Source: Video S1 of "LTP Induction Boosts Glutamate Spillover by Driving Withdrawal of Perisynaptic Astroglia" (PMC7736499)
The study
The authors image astrocytes in the CA1 area of living rodent hippocampal slices. They ask whether the very fine astrocyte processes near synapses change when synapses undergo long-term potentiation (LTP), a lasting strengthening of transmission.

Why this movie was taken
It is an example of the basic slice experiment. One CA1 astrocyte is loaded whole-cell through a patch pipette with the red dye Alexa Fluor 594 and imaged by two-photon excitation (810 nm) in a single optical section through the soma. LTP is induced in bulk by high-frequency stimulation of Schaffer collaterals (protocol: three trains of 100 pulses at 100 Hz, 60 s apart). Left and right show the same time series at two intensity ranges: left for the soma, right for the dim fine processes. The orange rectangle is an example region of interest. Most processes there are too thin to resolve; brightness in the region relative to the soma reports the fraction of tissue volume they fill. The printed clock runs from -10 to 20 min, with 0 presumably at induction. No scale bar; species for this cell (probably rat) is not stated.

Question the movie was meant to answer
Does the dye fluorescence in the region of fine processes, compared with the soma, change or stay the same around LTP induction?

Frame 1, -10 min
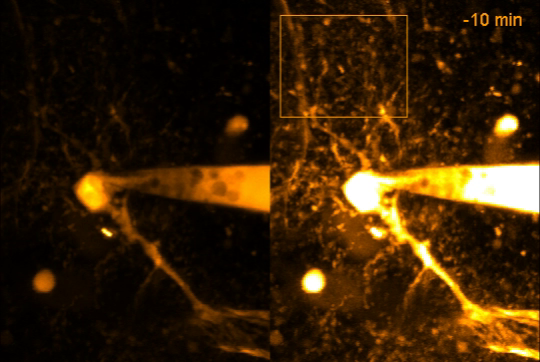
The cell is a living CA1 astrocyte, held whole-cell so that Alexa Fluor 594 diffuses from the pipette through its cytoplasm. Its soma gives rise to a few thick branches, which divide into a sponge of processes, mostly thinner than the microscope can resolve. One stout branch runs away from the soma and splays into bright parallel strands, probably an endfoot on a blood vessel. Among the fine processes, unlabelled Schaffer collateral axons release glutamate onto pyramidal-cell spines. Astrocyte membranes near such synapses are known to carry transporters that take up glutamate and channels that clear potassium, so how closely they approach a synapse influences how far glutamate spreads.

High-frequency stimulation should strengthen these synapses, and the experiment asks whether the astrocyte processes then withdraw, expand or stay put. Because dye fills the cytoplasm, the fine-process signal relative to the soma reports the tissue fraction they occupy.

Ten minutes before the clock's zero, the cell is at baseline: dye has reached the soma, branches and the dim mesh inside the region of interest. One frame cannot show that filling has levelled off. The isolated bright round bodies lack visible branches and may be dye-coupled neighbours or damaged cells that took up spilled dye.

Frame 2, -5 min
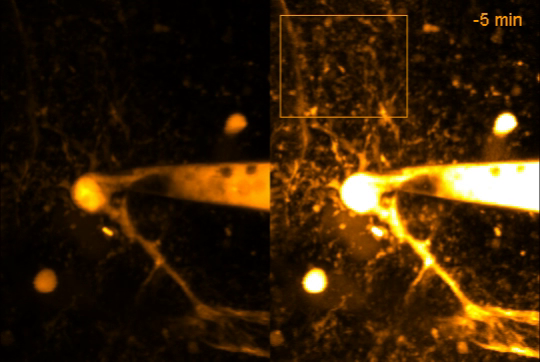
The astrocyte is still at baseline, before stimulation, and its fine processes show no clear growth or withdrawal. The mesh in the region of interest stays about as dim as before, and the soma keeps a similar brightness, so dye is not visibly still building up in the processes. This supports, without measurement, the idea that filling has largely levelled off. The branch points at the region's lower edge look fainter and different strands appear nearby, while the thick branch and putative endfoot keep their course. A slight shift of the optical section probably explains this better than remodelling.

The soma has gone from angular to rounder. That could be mild swelling under whole-cell recording or the same focus shift. A dye-poor pocket has enlarged inside the pipette mouth, probably membrane or cell material drawn in. If it obstructed the opening, it would slow dye exchange, but the soma has not obviously dimmed.

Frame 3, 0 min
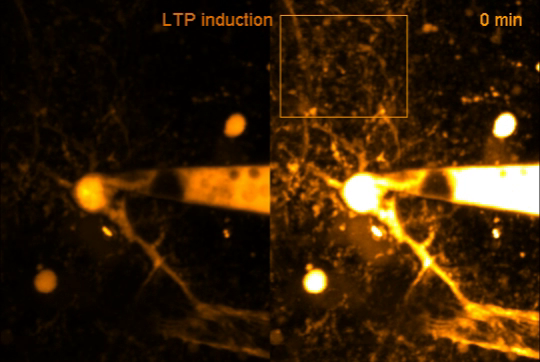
The slice reaches LTP induction, and in this frame the astrocyte's signal in the region of interest has dropped by about 4-6% relative to the soma since -5 min. High-frequency stimulation is known to make Schaffer collaterals release glutamate in bursts, opening NMDA receptors on pyramidal-cell spines; the resulting calcium entry starts lasting strengthening. Astrocytes then face a surge of glutamate and potassium to clear. None of this is visible here, and the label does not say whether the frame precedes or follows the pulses, so the drop cannot be assigned to them.

The loss is largest in the broad outer strand and the branch points along the region's lower edge; the mesh at its centre changes less. The pattern of strands inside the region has also rearranged, a process beside the soma and more endfoot strands come into view, the soma's outline is slightly smaller, and an isolated round body near the pipette looks larger. Together these favour a shift of the optical section as at least part of the cause over pure withdrawal of fine processes.

The dye-poor pocket now spans the pipette lumen, with dye still on its soma side. If this plug limits exchange, soma and processes could dim together, which the soma-normalised ratio would partly correct.

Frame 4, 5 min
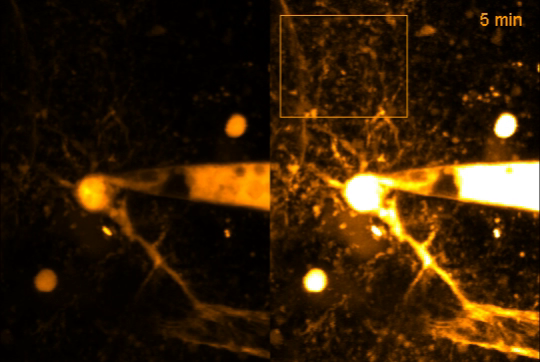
Five minutes after presumed LTP induction, the astrocyte's signal in the region of interest stays at the lower level reached at 0 min: relative to the soma it has changed by less than about 1% since then. If the stimulation worked, NMDA-receptor signalling should now be strengthening synapses as spines insert AMPA receptors and rebuild their actin, but neither spines nor transmission is visible here. No wholesale withdrawal or expansion follows the label, although processes below the resolution limit could move in opposite directions within the region and cancel.

The strand pattern in the region has partly returned to that seen at -5 min, yet the outer strand and the branch points stay dimmer than before induction. A lasting small loss of tissue fraction and a section that has not fully returned are both still possible.

The soma stays round without swelling, and the main branch and putative endfoot keep their form. A second limb becomes clearer at the branch point near the region's lower edge, more likely through a focus shift than new growth. Inside the pipette, the dye-poor plug has shifted slightly away from the soma and changed shape, but still spans most of the lumen, so restricted dye exchange remains possible.

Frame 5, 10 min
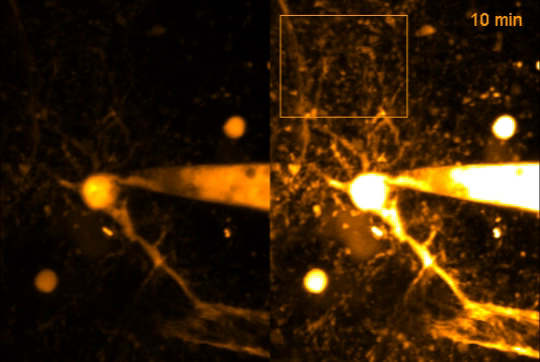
Ten minutes after presumed induction, the astrocyte still shows no wholesale retraction or growth of its fine processes. The signal in the region of interest and that of the soma both rise by about 4%, so their ratio, the guide to tissue fraction, stays where it was at 0 and 5 min. The main branch, its side limbs and the putative endfoot hold their courses. The strand pattern in the region now closely matches that at 5 min, so the optical section there has steadied.

The clearest change is inside the pipette: dye now occupies most of the formerly dark gap, so the plug has probably loosened, moved or left the optical section. The joint small rise in soma and mesh is what slightly freer dye supply would give, although its size argues against a severe shortage earlier. The edge of the endfoot that the main branch joins brightens more, by about 14%, probably because it lies better in focus.

The soma has moved toward the pipette by about a seventh of its diameter, perhaps through small tissue or pipette drift. Beside it, a faint rounded body stands out more, possibly a neighbouring soma entering focus or taking up a little dye.

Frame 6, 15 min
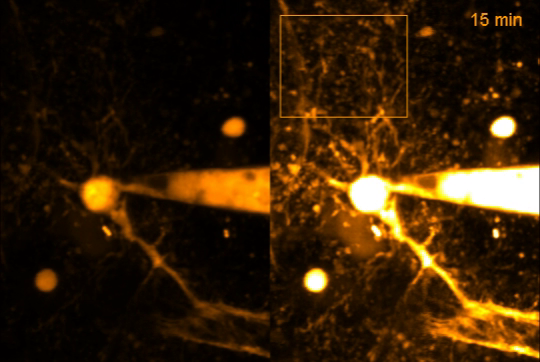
Fifteen minutes after presumed induction, the astrocyte's fine processes show no further loss of tissue fraction. The mesh in the region of interest keeps the brightness it had at 10 min to within about 1%, as does the soma, so their ratio is unchanged. The strands in the region, including the broad outer one, also keep nearly the same pattern and brightness, which means the optical section is steady enough here that a progressive withdrawal of several per cent between 10 and 15 min should have shown. A few twigs between the region and the soma have sharpened, probably a local change of focus. The region still sits about 7% below its level at -10 and -5 min relative to the soma, a difference that was already present at 0 min.

The main branch and putative endfoot hold their form, so the cell has not lost its larger architecture.

A compact dye-poor pocket is back near the pipette tip, so the plug had not cleared for good by 10 min. Dye still runs past it toward the soma, which has not dimmed, so dye supply is not visibly failing.

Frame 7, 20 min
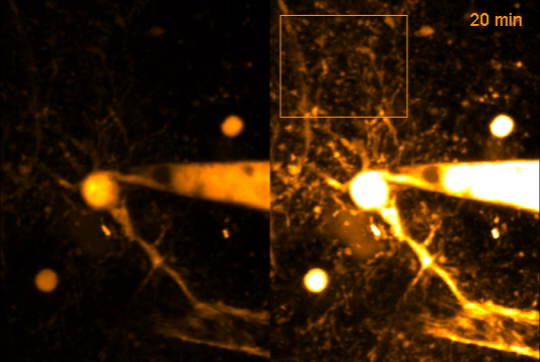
Twenty minutes after presumed induction, the astrocyte keeps its overall architecture, and its fine processes show neither withdrawal nor recovery. The mesh in the region of interest and the soma both stay within about 1% of their brightness at 15 min, and the strand pattern is nearly the same. The ratio of region to soma has therefore been flat since 0 min, about 7% below its level at -10 and -5 min. The lower level is borne mainly by the outer strand, the branch points and parts of the region's edge, while the mesh at its centre is almost back to its baseline ratio. Such patchiness fits a changed optical section at least as well as a general thinning of fine processes.

If LTP was induced, thinner or withdrawn processes near potentiated synapses could let glutamate spread farther, but this movie shows neither the synapses nor glutamate. It rules out gross retraction, not a modest decrease.

The pipette and soma have moved slightly together, so the cell probably remains attached. The dye-poor pocket is rounder, and dye still passes beside it.

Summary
A CA1 astrocyte spreads from its soma through a few thick branches into a mesh of mostly unresolvable processes among synapses. In astrocytes generally, this mesh clears glutamate and potassium, so its closeness to a synapse can affect how far glutamate spreads. Dye fills the cytoplasm, so mesh brightness relative to the soma reports the tissue fraction the processes occupy.

From -10 to 0 min the soma became rounder and many strands changed visibility, probably in part through focus shifts. Between -5 and 0 min the region's signal relative to the soma fell by about 4-6%. High-frequency stimulation at about 0 min should have strengthened Schaffer collateral synapses through NMDA receptors, but the movie shows no synaptic response. From 0 to 20 min the ratio stayed flat, with no gross retraction or growth. At 10 min soma and mesh rose together by about 4% as the dye-poor pocket in the pipette mostly filled, showing that dye exchange may not have been constant; the pocket was back at 15 min. The main branch and putative endfoot persisted.

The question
The movie answers partly. Relative to the soma, the fine-process signal is about 7% lower from 5 to 20 min than at -10 and -5 min, the direction expected if processes filled less of the tissue. But the fall is already present in the 0 min frame, and nothing further is lost afterwards. If that frame followed the pulses, the fall could be a rapid response; if it preceded them, LTP cannot have caused it.

The fall is also uneven. The outer strand and branch points lost most, the central mesh is within a few per cent of baseline, and some other parts of the cell's territory became brighter. The strand pattern rearranged most around 0 min and was nearly constant from 5 min on, so a shift of section at about 0 min could explain some or all of the step. With only two earlier frames, themselves differing by 1-3%, this cell alone is not convincing. A firm answer needs a longer baseline, unstimulated control cells, several sections and confirmation of LTP.

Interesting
1. The soma rounds between -10 and 0 min and stays round, yet its outline does not enlarge overall: its area stays within about 5% of the -10 min value. Swelling is therefore not supported; a shift of section or the pull of the pipette could reshape it. Confidence in the rounding is moderate, in its cause low. Z-stacks with access-resistance and osmolarity controls would test this.

2. A faint rounded body beside the soma becomes gradually brighter until 10 min and then stays level, while the tissue beyond it darkens. It could be a neighbouring cell receiving dye through gap junctions, a cell taking up spilled dye, or one entering focus. Confidence is low. Z-stacks, an astrocyte marker and gap-junction block would separate these.

3. The edge of the putative endfoot that the main branch joins brightens by about a quarter from 5 to 20 min, while the soma rises by only about 4% and the region's ratio stays flat. Focus is the simplest explanation; a slow change in the thickness of the endfoot is a guess. The brightening is fairly certain, its cause is not. Vessel labelling and z-stacks, with endfoot and mesh ratios measured in stimulated and NMDA-receptor-blocked slices, would test it.

